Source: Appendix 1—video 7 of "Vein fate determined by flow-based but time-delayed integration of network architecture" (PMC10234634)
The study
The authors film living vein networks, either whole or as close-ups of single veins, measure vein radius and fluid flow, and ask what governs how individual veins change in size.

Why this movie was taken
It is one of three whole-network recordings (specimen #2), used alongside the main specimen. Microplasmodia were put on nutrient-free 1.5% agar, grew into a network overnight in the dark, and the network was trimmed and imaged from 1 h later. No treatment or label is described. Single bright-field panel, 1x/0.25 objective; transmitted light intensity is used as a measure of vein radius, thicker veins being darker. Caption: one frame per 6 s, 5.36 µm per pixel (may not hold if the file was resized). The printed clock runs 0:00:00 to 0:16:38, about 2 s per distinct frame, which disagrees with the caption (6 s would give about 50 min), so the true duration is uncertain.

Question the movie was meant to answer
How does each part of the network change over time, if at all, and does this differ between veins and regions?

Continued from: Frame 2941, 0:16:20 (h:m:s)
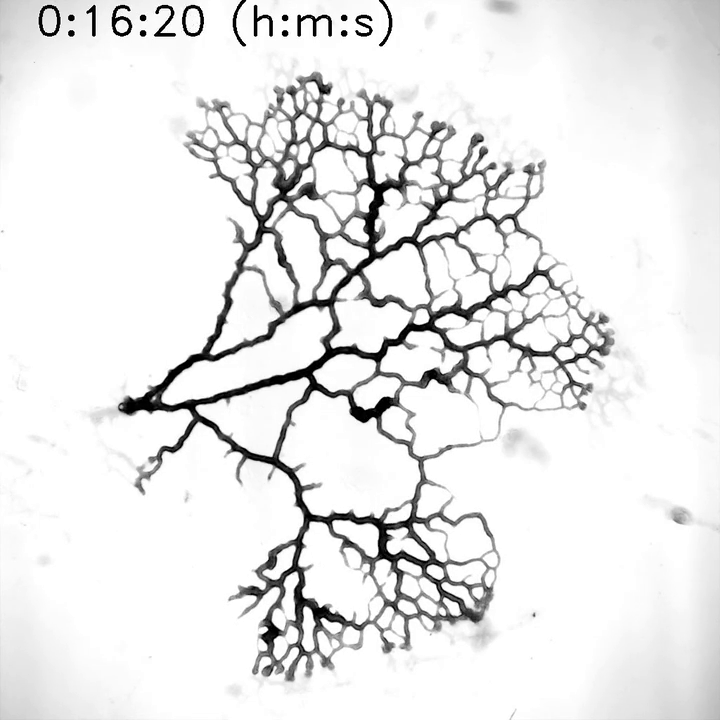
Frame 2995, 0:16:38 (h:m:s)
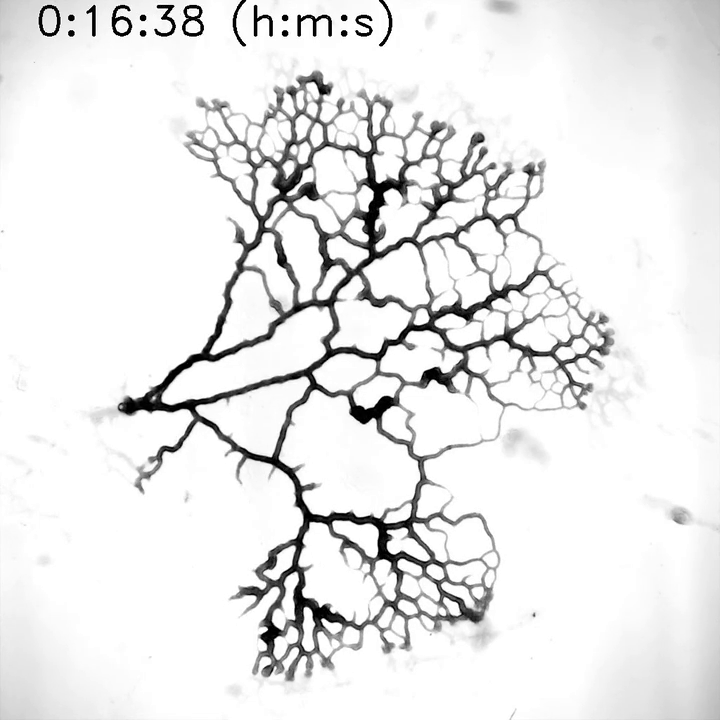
The cell is pumping endoplasm back out of its middle trunk, which slims progressively from the arch to the stump and so undoes its latest refill. Over the same interval the looped side vein between the near-side and upper trunks fills slightly, the near-side trunk swells briefly and empties again, and the upper trunk's far branch narrows. This fits cortex contracting in one region as another relaxes, although flow itself is not visible.

The slower changes do not reverse with this exchange. The chain's lump and the swollen middle branch of the upper fan go on darkening, the arm below the arch remains as stubs, and the bridge's lost root has not refilled. No new break is clear.

By the end, connected veins have diverged. The trunks oscillate and persist but have slimmed by roughly a third since the start, losing most of their spurs. The bridge's spare connection and the cross-vein between the lower and middle trunks have widened. Many fine loops have disappeared, often beside veins that survive, and endoplasm has gathered in swellings and margin tips. Local position and spare routes probably help decide each vein's fate, but width alone cannot show whether flow is the cause.

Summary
This Physarum network is a single cell whose contractile cortex, known from other work, pumps endoplasm through connected tubes. Flow and the wall were not resolved here. The printed clock probably runs about three times too fast a schedule: the caption's 6 s per frame would make the recording about 50 min.

At 0:00:00 thick, spur-bearing trunks feed two fans edged with fine loops. Two kinds of change then overlap. Veins swell and drain in irregular cycles of about 50–80 s on the printed clock, with neighbouring trunks sometimes changing oppositely, as expected of pumping. Beneath this run slower changes lasting several cycles. The upper–middle connector widens near 0:04:56, stays wide past 0:08:03, then shrinks below its starting width. Crossbars in the mesh beside it part by about 0:06:10 and do not rejoin. From about 0:07:01 a side vein takes over supply of a central bridge, whose other root is nearly lost by 0:11:31; the side vein stays nearly twice its starting width to the end. Strands inside the lower fan are lost between 0:09:51 and 0:12:58, and loops along the lower trunk by 0:14:00. Swellings build from about 0:11:31 in the lower fan and beyond the near-side trunk's fork, and from about 0:13:30 in the chain and the upper fan's middle branch. The trunks slim by roughly a third, yet the network's total darkness falls only about 6%, so endoplasm is probably mostly redistributed rather than lost. The whole backbone survives.

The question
The movie answers that every part changes, and differently even between close neighbours. Compare 0:00:00, 0:09:51 and 0:16:38. Trunks slim steadily but persist. Closed loops fall from about 190 to 110, by a count that depends on how faint a vein is included, with losses in fine side routes. Some thin veins gain instead: the bridge's side vein and the cross-vein joining the lower and middle trunks end about 1.6–1.8 times wider, so a thin vein is not bound to vanish. Others, such as the connector, widen for several cycles and then shrink, so direction is not fixed. Thin veins can also empty almost to invisibility and refill, so only gaps that persist count as loss. In the two other whole-network recordings of the same study, loops also fall sharply and dark lobes are present at the ends of surviving veins, so the pattern is not peculiar to this specimen. The movie does not show what sets each vein's fate, because flow was not visible.

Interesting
1. Endoplasm gathers in irregular swellings that grow through the pumping rhythm, notably in the lower fan's near-side branches, the chain toward the link and the upper fan's middle branch (0:11:31–0:16:38). Collapsing neighbours may trap it, or the local cortex may have softened. The swellings are clear, their cause is a guess. Tracking particles and imaging labelled actin would separate these.

2. The trunks near the stump lose most of their side spurs and become smoother between 0:00:00 and 0:16:38, from roughly 40 spur ends to about 10. Spurs are probably remnants of pruned veins being absorbed, since new stubs form where loops break and then shorten. I am confident of the loss, and moderately of its origin. Following each spur at higher magnification, and counting births against resorption, would test it.

3. Many margin veins end in rounded, swollen tips by 0:14:00–0:16:38, inside faint outer traces. Most of these tips hold their position while they swell, so the edge is neither clearly advancing nor retreating during the movie; the outer traces probably date from an earlier retreat. The cell may be storing cytoplasm there, though stalled new growth is possible. Confidence is moderate. Comparing fed and unfed networks, with volume tracked by a dye, would test it.

